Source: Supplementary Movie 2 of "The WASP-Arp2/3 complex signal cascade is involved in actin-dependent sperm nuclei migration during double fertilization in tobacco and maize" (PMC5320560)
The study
The authors fuse isolated sperm cells with egg cells, central cells or ovule protoplasts in vitro, film the sperm nucleus, and use inhibitors of the cytoskeleton and associated proteins to ask what moves it.

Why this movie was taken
It is a control for one drug, 2,3-butanedione monoxime (BDM), an inhibitor of myosin ATPase; no fertilization is shown. Leaves of transgenic tobacco (Nicotiana tabacum) carrying p35S::coxIV-GFP, a mitochondrial marker, were imaged by confocal microscopy (488 nm excitation). The bright objects are labelled mitochondria, shown in black-red-yellow, apparently a false-colour intensity scale. According to the text, the movie covers leaf before treatment, in 2 mM BDM, and after BDM was washed out. The sample frames show a single panel with no labels, so where one condition gives way to the next is not marked there, and it is unsure whether the same field is followed. Frame interval and scale are not given.

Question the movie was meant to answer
How do mitochondria in tobacco leaf cells behave without BDM, with it, and after its removal?

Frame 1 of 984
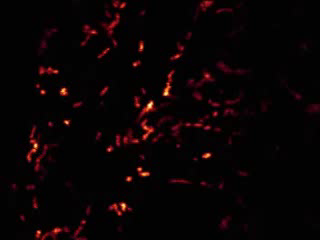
The mitochondria of these tobacco leaf cells form a scattered population of separate organelles, made visible by GFP that the coxIV targeting sequence carries into them. They appear as dots, short rods and a few longer, bent threads, some of which may be several mitochondria lying end to end, as is usual in plant cells, where the mitochondria rarely fuse into one network. Several line up in files, and wide unlabelled areas separate them. These areas are probably mostly vacuole, which would confine the mitochondria to the thin cortical cytoplasm and the strands crossing the cell, though neither walls nor vacuole are labelled here. Dimmer, blurred mitochondria probably lie out of the focal plane.

In other plant cells, class XI myosins use ATP to walk along actin bundles, carrying organelles and helping drive cytoplasmic streaming; the files seen here would fit such tracks, but actin is not shown. BDM is meant to block the myosin ATPase, so if myosin drives the traffic, mitochondria should slow or stop in the drug and recover after washout. BDM is not very selective, so recovery would show reversibility rather than prove the target.

By the stated order this should be the untreated leaf. The mitochondria are well dispersed, but one frame cannot show whether they are moving.

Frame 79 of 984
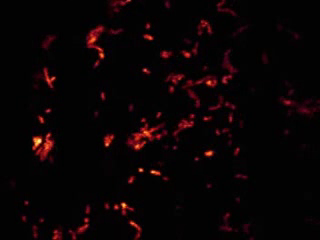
The mitochondria are being carried actively but unevenly through the cytoplasm, so this presumably untreated leaf shows live organelle traffic. A file slanting toward the middle of the field shortened as its mitochondria apparently fed into one spot; they piled into a compact, bright knot, which then loosened into a broader, dimmer cluster. A second group packed together near the left-hand edge of the labelled area and is still dense. Meanwhile a short rod below and to the right of the central cluster hardly shifted, and a small group lower down kept its core in place while a thread was drawn out of it toward the lower edge.

Directed convergence beside near-stationary neighbours argues against simple diffusion or drift of the whole leaf. It fits motors working along particular tracks, probably myosin XI on actin, with passive carriage by streaming also possible. The knots may form where strands meet or mitochondria stall; their brightness probably reflects crowding rather than fusion or more GFP. Without a frame interval, speed cannot be given.

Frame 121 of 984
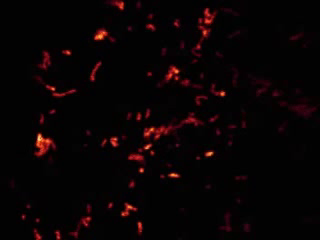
Mitochondria remain in active traffic, and several now follow one another along shared routes, which strengthens the case for fixed tracks. Short threads left the tail of the upper-left cluster one after another and travelled down much the same curve. The first ones apparently met an arc of mitochondria near the left side, and another is still on its way as the cluster becomes compact. Meanwhile a small group left the file above the central cluster and moved steadily down into it.

The central cluster condensed again into a bright knot, then was drawn out into a slanting file continuous with neighbours to its upper right. Such crowding is therefore reversible, more like stalling or congestion than permanent clumping.

The rod to the lower right of this cluster stayed put, probably tethered or off any active track, and the left-hand group stayed dense. Repeated use of one path fits myosin XI on actin bundles, although streaming could carry mitochondria the same way. Nothing yet suggests BDM arrest.

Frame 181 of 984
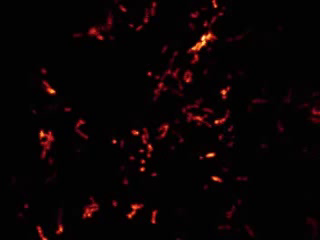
Mitochondria are switching between pausing and travelling, and the clusters exchange members with their surroundings rather than acting as fixed stores. The file of threads that met the arc near the left side bunched there; as the arc emptied, it left a blurred clump that stayed put and faded, probably by leaving the focal plane. From the opposite side, a curved thread beside the central group straightened and travelled up and outward toward that flank, behind a short rod taking the same course, so traffic in this part of the cell runs in both directions. The dense left-hand group also let go of a thread, which moved steadily down the outer flank, while the group itself opened into a loose ring. The central file split, its lower part bunching briefly before scattering into single mitochondria. The upper-right cluster packed into a bright knot, then was drawn out into a slanting file, repeating the earlier congestion and release.

One rod and a single dot stayed put, but another rod, still for most of the interval, moved off sideways at the end. Stillness can thus be temporary, perhaps with tethering giving way to motor attachment or capture by a streaming strand. Traffic continues, with no sign of BDM arrest.

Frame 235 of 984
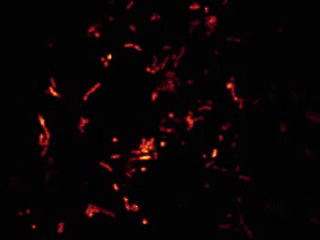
Mitochondria are being relayed along a route through the middle of the field, with one crowd dispersing as another forms downstream. The slanting file at the upper right fed down into the dim central network, which stretched into a longer file; its lower end then broke away and reached a crowd farther down, now a dense cluster. This repeated, mainly one-way transfer fits transport along linked bundles, though class XI myosin pulling and streaming remain indistinguishable.

Other mitochondria take separate courses. The upper-left cluster split, with a thread leaving sideways while small dots moved down, so neighbours can enter different paths. Of the two rods at the lower right, one apparently ran off toward the lower edge, while the other stayed but gradually swung from lying flat to upright. That pivoting suggests a tether at one point, with shear or a motor turning its free part. The dot left of the new cluster hardly moved.

Traffic remains vigorous, with no sign of BDM arrest.

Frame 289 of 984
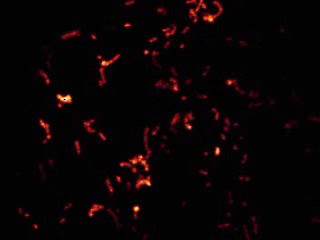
Mitochondria are again moving both ways along the left flank, so the mainly one-way transfer belongs to the central route at most. A short rod beside the central cluster travelled steadily up and outward, turning upright, past a clump that barely moved, then apparently reversed. Farther up, another thread moved up to a trio of dots and joined a Y-shaped group there. Because plant class XI myosins generally walk one way along actin, opposite travel suggests oppositely oriented filaments or separate streaming strands; in Arabidopsis root hairs, mitochondria heading opposite ways do use distinct filaments [PMC2694364].

Near the left edge, one bright clump crept inward and slowed while threads arrived behind it and packed against it, as congestion predicts. The central cluster instead loosened into two groups, and the upper-right cluster opened into loops, perhaps around an unlabelled organelle.

The long-still dot dimmed, shifted and vanished from its place, while the upright rod stayed, consistent with a firmer tether. Nothing indicates BDM arrest.

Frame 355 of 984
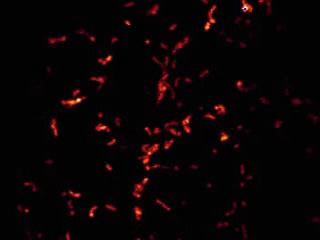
Mitochondrial traffic stays vigorous, and the central route is again passing crowds onward. The looping upper-right cluster stretched into a slanting file, which pulled free and ran down to the middle of the field, where threads now converge. Farther down, the central crowd regrouped into a ring, then extended a tail that broke away as a separate clump. Opposite traffic also persists: the long arm of the Y-shaped group on the left detached and travelled up and inward, leaving its dots behind. This strengthens the case for separate, oppositely directed tracks or strands.

On the left flank, the bright clump loosened into an elongated group, so its congestion too was reversible. The rod that had reversed continued downward, turning flatter and slowing, as if changing track or losing its pull.

The long-still upright rod crept upward and became part of a small knot, so its tether was less firm than I suggested. Nothing resembles the general slowing expected if BDM blocked the motors.

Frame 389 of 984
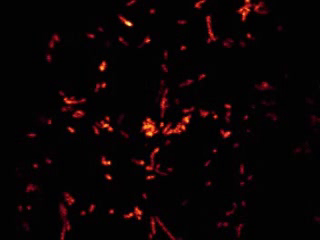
Traffic down the central route has piled up again. The looping file above it stretched into a hooked, arched thread; its lower limb then ran into two short rods just downstream and a large, tufted cluster formed there, at first still joined to a stub of the limb while the arch was left behind and came apart. This is congestion in the making: the file met the rods and stalled. Mitochondria from a dim loop then drew out into a file and followed the same course, supporting a persistent track or strand. A second crowd beside the cluster packed and reopened into a slanting file.

Farther down, mitochondria are dispersing: the clump that had broken away split into single rods, while a thin, straight thread slid down from the second crowd and bent. Near the lower left, threads moved up from the edge.

A scatter of dots on the right hardly moved, so immobility is local. Moments when everything stands still are not BDM arrest: each image is held for about six frames, and transport continues at every new image.

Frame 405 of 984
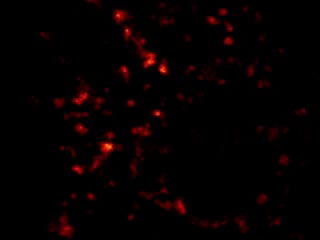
The mitochondria of a different field, or of the same leaf refocused, are now shown: nearly every organelle is replaced in one abrupt step, too completely for transport. By the stated order this is probably the start of the 2 mM BDM section, though nothing marks it.

Just before the change, traffic was still active. The dim file above the central cluster had thinned as the cluster spread into a looser mesh, while rods farther down gathered into a bright knot that had opened again in the section's last image. The presumably untreated section therefore ended without arrest, its mitochondria rearranging up to the final image.

The new mitochondria are mostly dots and clumps, with a few short files, some along an arc beside a wide unlabelled area, perhaps pressed into thin cytoplasm around a vacuole. They look dimmer, rounder and more blurred, but softer focus could explain this, so neither fragmentation nor loss of GFP can be inferred. A single frame cannot show whether they move; if myosin is blocked, these clumps should hold their places rather than exchange members as before.

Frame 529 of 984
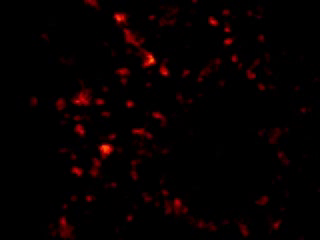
Long-range mitochondrial transport has almost stopped in this field. Nearly every clump and single dot keeps its place and neighbours, whereas over fewer frames the earlier section showed clusters emptying and files running between them. This is the predicted result if BDM has disabled myosin XI, and with it streaming, so this is probably the drug section. If frames were taken at a different rate here, the contrast would be less certain.

The mitochondria are not frozen: they jiggle, pivot and change outline. The tail below the brightest clump broke into beads, a flat rod to its upper left became separate dots, and a dim group at the upper right of the field lined up into a short file. These small, undirected shifts suggest thermal motion on loose tethers, perhaps with residual motor or actin activity. The beading could be division or merely separation of neighbours.

Most mitochondria dimmed together and then recovered, which suggests focus drift rather than GFP loss. Only washout can show whether the arrest is reversible.

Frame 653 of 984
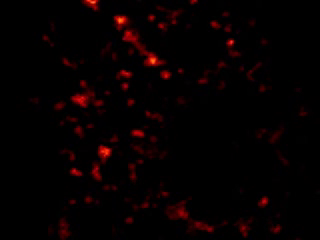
The mitochondrial arrest persists, now over a stretch long enough for whole clusters to have emptied and refilled in the earlier section. The slanting chain of bright clumps, the brightest clump on the left and the mitochondria bordering the wide unlabelled area all keep their places, and no file runs between them. This sustained loss of directed transport fits BDM holding myosin XI inactive and streaming stopped, although general drug toxicity could look similar. Nothing suggests washout recovery yet.

Local movement continues without net travel. The tail below the brightest clump has closed from beads into a nearly continuous rod, which favours neighbours shifting against one another over the division I considered earlier. The cluster above it showed a short arm that later looked like a separate dot, perhaps a loosely held mitochondrion swinging. Partway through, a short file appeared at the upper left as several mitochondria elsewhere faded together; a small focus shift explains this better than transport, and may also have exposed the arm.

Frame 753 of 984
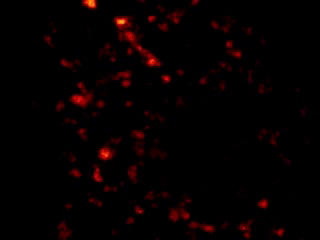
The mitochondria remain arrested: no file has run between clusters, and no sign of washout recovery has appeared. The slanting chain, the round clump on the left and the groups around the wide unlabelled area are all where they were. With their neighbours kept this long, the mitochondria are probably held by the surrounding cytoplasm or by tethers to actin or other organelles, while BDM keeps myosin XI, and with it streaming, inactive.

What motion remains is local. The short arm on the left-hand cluster rejoined its outlying dot and stayed joined, supporting one loosely held mitochondrion or pair that had bent partly out of focus. A faint short row of mitochondria became visible beside the small group to its upper right, without any of them being seen to travel there. A rod above and to the right of the round clump tilted and then swung partly back. Near the bottom, a fuzzy cluster resolved into two clumps and its neighbouring file developed gaps, more likely by slight shifting than by division. Most mitochondria dimmed together and then recovered almost fully, again pointing to focus drift rather than bleaching.

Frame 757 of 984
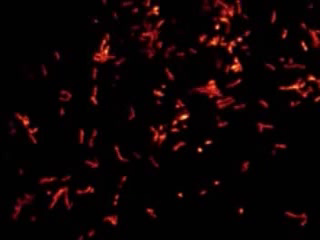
A different set of mitochondria is now in view, after one abrupt step in which every clump and dot was replaced at once; no transport could do this, least of all in a cell whose mitochondria held their places to the last frame. By the stated order this is probably the start of the washout section, so the drug-treated field ended without recovering.

These mitochondria are separate rods, dots and bent threads, some end to end in files, others in V- or Y-shaped groups and dense tufts. They resemble those of the first section, and the files would fit alignment along actin bundles. Their crisper, longer outlines could reflect better focus or another cell, so they do not show that BDM had rounded the mitochondria.

Motion is not yet visible. If myosin XI has regained activity, files should run and tufts exchange members. Because this is apparently another field, even that would not show arrested mitochondria restarting, only that traffic occurs after washout.

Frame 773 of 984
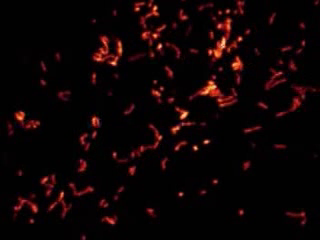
Directed mitochondrial traffic is running in this probable washout field: groups rearranged more over these few frames than the drug-treated field did over a hundred. A clump near the centre packed together, loosened and was drawn out into a curved file reaching toward a bent thread to its lower left. The forked group at the right edge lost its prongs as its mitochondria trailed down into a slanting file. The lower part of a vertical file on the left moved downward, leaving a rod behind, while the tuft above it gained a second arm and opened into a loop.

This fits myosin XI pulling on actin bundles again, with streaming restored, and supports reversible inhibition over lasting toxicity. A different field or frame rate still limits the comparison, and the brief standstill midway is probably repeated frames.

Several dots and a hooked thread at the lower right barely moved, so transport is again locally uneven, as before treatment; those mitochondria are probably tethered or off active tracks.

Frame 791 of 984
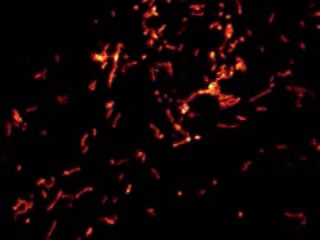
Mitochondria in this probable washout field are again being drawn along shared routes between crowds, which strengthens the case that the transport machinery works after BDM is removed. The cluster above the central one was drawn into a long file that reached down to it and then loosened into a loop. The central cluster in turn extended an arm that reached the bright clump at its lower left, although no mitochondria were clearly seen crossing it. Such stretching of groups toward one another resembles the untreated section and fits myosin XI pulling on linked actin bundles, with streaming still a possible carrier.

Elsewhere, the looped group at the upper left opened and sent a straight file downward, while the curved file below the centre broke into separate rods. Several rods advanced from the right flank toward the centre. The dots and hooked thread at the lower right stayed put, so anchoring or lack of an active track remains local.

The stop-and-go pattern shared by the whole field comes from each image being held for about six frames, so it cannot be read as motors stalling.

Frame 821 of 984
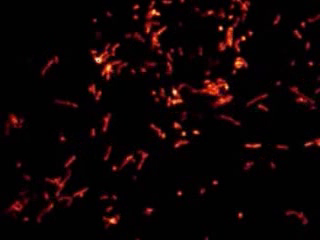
Mitochondrial traffic continues in this probable washout field, so the recovery is sustained. A bright rod came in from the right edge toward the centre, apparently passed a stationary rod on the same line, then slowed. The long file at the upper left shortened, forked and bunched beside the neighbouring tuft, while the ring near the lower left collapsed into a fuzzy clump, again showing congestion forming as well as clearing. These directed moves fit active myosin XI on actin, or the streaming it drives.

The arm from the central cluster thinned but held its curve while mitochondria around its far end rearranged; that end then shifted upward, its clump separated into pieces, and the arm buckled. It is probably a stretched mitochondrion or several end to end, going slack as the pull eased.

The lower-right dots and hooked thread still hold their places, so immobility there remains local rather than a general residual block.

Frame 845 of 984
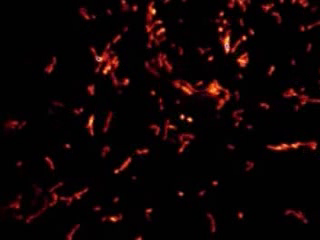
Mitochondrial transport remains vigorous in this probable washout field, and one route shows both onward travel and congestion. On the right flank, the rod that had slowed set off again toward the centre and probably joined the group below the central cluster. The stationary rod behind it stayed, and mitochondria arriving from the right edge packed against it into one continuous, bright file. That fits a shared track with a local hold-up, and passage past that rod shows the hold-up is only partial.

Above the centre, a file extended down to the far end of the arm; several mitochondria apparently gathered alongside it into a thick group, still joined to the cluster by a thin thread. On the left, a small clump stretched into a file and sent a bright rod downward, while a thread crept up from the lower edge. Such varied directions suggest several actin bundles or streaming strands carrying mitochondria at once.

The lower-right dots and hooked thread still hold their places.

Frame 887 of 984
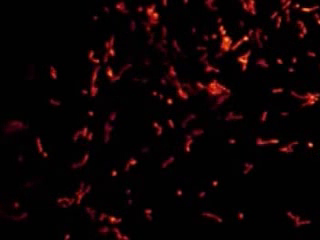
Mitochondrial traffic stays vigorous in this probable washout field, and the hold-up on the right flank has cleared. The packed file there broke up early, with pieces running toward the centre and even the long-stationary rod leaving its place. Fresh mitochondria then entered from the right edge as a hooked file that straightened and advanced along a similar course, so the track apparently stayed usable, as expected if myosin XI is active on a lasting actin bundle.

The upper-left tuft also unloaded. A blurred clump left its lower hook and travelled steadily down, stretching into a file, probably out of focus in a strand at another depth; the rest later drew out into separate files. Several rods apparently ran from the centre toward the lower edge and joined a crowd there.

At the lower right, the dots stayed put, but the hooked thread became forked and a curved thread nearby swung from upright to nearly flat about its upper end. That suggests point tethers with the free parts pushed by flow or pulled by motors.

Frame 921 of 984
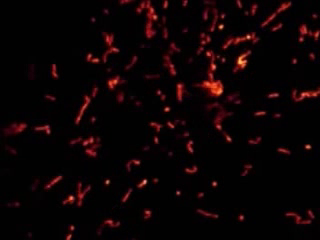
Mitochondria in this probable washout field are still being actively redistributed, and the crowd above the centre has now emptied. It drew out into a file that reached down to the central cluster, then thinned to a beaded chain while the cluster became compact and bright. This hand-on from one crowd to the next fits myosin XI on linked actin bundles, though streaming could also carry them.

At the upper right, a forked clump stretched into a file aimed below the central cluster and then left its place, while a brighter clump beside it stayed; a dim clump nearer the cluster may be its continuation at another depth. On the left, a file descended and straightened while a thread farther out apparently moved up toward the blurred clump, so opposite routes operate side by side. The crowd at the lower edge largely dispersed.

A rod on the right flank swung from upright to nearly flat with little travel, and the lower-right dots held: tethering persists locally while transport runs around it.

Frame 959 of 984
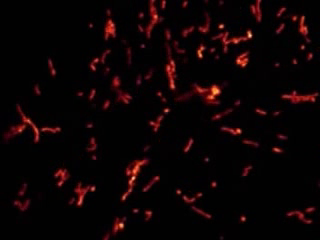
Mitochondria are still being redistributed rapidly in this probable washout field, so transport remains restored to near the end of the movie. Below the centre, a new crowd has assembled: a dim clump under the central cluster moved down and apparently joined a smaller group there, then the pair packed into one bright file. The central cluster kept its place, but the beaded chain feeding it from above broke up, so that supply route emptied while another filled.

On the left, the descending file ran outward to the blurred clump and became part of a long bent thread, which then drew up past it. That turn suggests one strand joining another. On the right flank, short rods again entered from the edge and advanced toward the centre, while a nearby rod moved back to join the hooked file, which straightened. Opposite travel so close together fits antiparallel actin bundles carrying myosin XI, or separate streaming strands.

The lower-right dots and forked thread stayed put, so local anchoring persists.

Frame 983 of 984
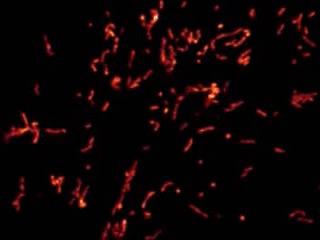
Mitochondrial transport in this probable washout field stays active to the end. Below the centre, the packed file condensed into a bright knot, opened out and was redrawn as a long, straight file. Above the central cluster, another file withdrew from it and splayed into a U, while the cluster kept its place and drew out a curved tail. Such recoil and stretching fit myosin XI pulls and streaming acting on loosely joined groups. On the right flank, a rod separated from the dot at its tip and ran toward the centre, while the file at the edge bunched up. The lower-right dots held.

Taken together, the sections show vigorous but uneven traffic, then near-arrest with local jiggling, then traffic again. In the stated order, this supports a reversible BDM block of actomyosin-driven movement. Unmarked conditions, apparently different fields, unknown frame intervals and BDM's poor selectivity mean it cannot prove myosin is the target.

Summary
Plant mitochondria are separate organelles that actomyosin is known to distribute, with class XI myosins pulling along actin and driving streaming; here only coxIV-GFP mitochondria are visible. In the first section (frames 1 to about 404, presumably untreated), mitochondria ran in files along shared routes, which add up over time to a branching set of strands, piled into bright knots, then dispersed, with clusters exchanging members. Opposite travel was visible by frame 181, while a few mitochondria stayed put for long stretches. At frame 405 another field, or a refocused one, appeared. Until about frame 756, probably in BDM, clumps and dots kept their places and neighbours; only jiggling, pivoting and small outline changes remained, as expected if directed transport fails while loose tethering and thermal motion persist. At frame 757 a third set appeared, probably after washout. Traffic was evident by frame 773 and continued to frame 983, again with congestion, release and locally anchored mitochondria. Each image is held for about six frames throughout, giving about 67, 59 and 38 separate images; the true interval is unknown.

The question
The movie answers this partly. Without BDM, mitochondria travel vigorously but unevenly (frames 1–404). In the probable BDM section they nearly stop travelling but still jiggle (compare frames 529, 653 and 753). After probable removal, directed traffic is present again (frames 773–983). The mitochondrial pattern keeps a correlation of only 0.31 over ten images before the drug, 0.85 in the middle section and 0.39 afterwards; from one image to the next, the first and last sections are alike (0.78 each). The middle pattern changes less over thirty images (0.64) than the others do over three (0.56 and 0.60), so a different frame rate would have to be more than tenfold to explain the contrast. In the stated order this supports reversible inhibition. However, conditions are not marked and the sections appear to show different fields, so arrested mitochondria were never seen restarting. Only pauses longer than one image could be measured. The movie cannot separate direct myosin pulling from streaming, or show that myosin is BDM's relevant target. In Arabidopsis root hairs 10 mM BDM slowed mitochondria only to about 70% of control speed [PMC2694364], so near-arrest at 2 mM suggests a more sensitive cell or an added effect; in heart cells BDM also inhibits respiration [PMC4760411].

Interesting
1. Some mitochondria held position beside active traffic, notably the lower-right dots through the washout section, while rods nearby pivoted about one end. This could mean point tethers to actin, ER or the cortex. Immobility is clear; tethering is moderately likely. Co-image these structures, and try to pull mitochondria free with optical tweezers.

2. Mitochondria moved in opposite directions on neighbouring routes (frames 167–185, 235–289 and 921–959). Antiparallel actin bundles or separate streaming strands could explain this; in root hairs opposite movements use distinct filaments [PMC2694364]. The movement is fairly certain, the cause here is not. Track mitochondria with labelled actin and inert tracer particles, and compare myosin XI mutants.

3. Mitochondria in the probable BDM section looked rounder and more clumped than the rods and threads elsewhere. Arrest or drug stress might alter division, fusion or clustering, but softer focus or another cell could explain it; confidence is low. Take z-stacks of one cell before, during and after BDM, with photoconvertible matrix protein to follow fusion, and compare a dominant-negative myosin XI tail.

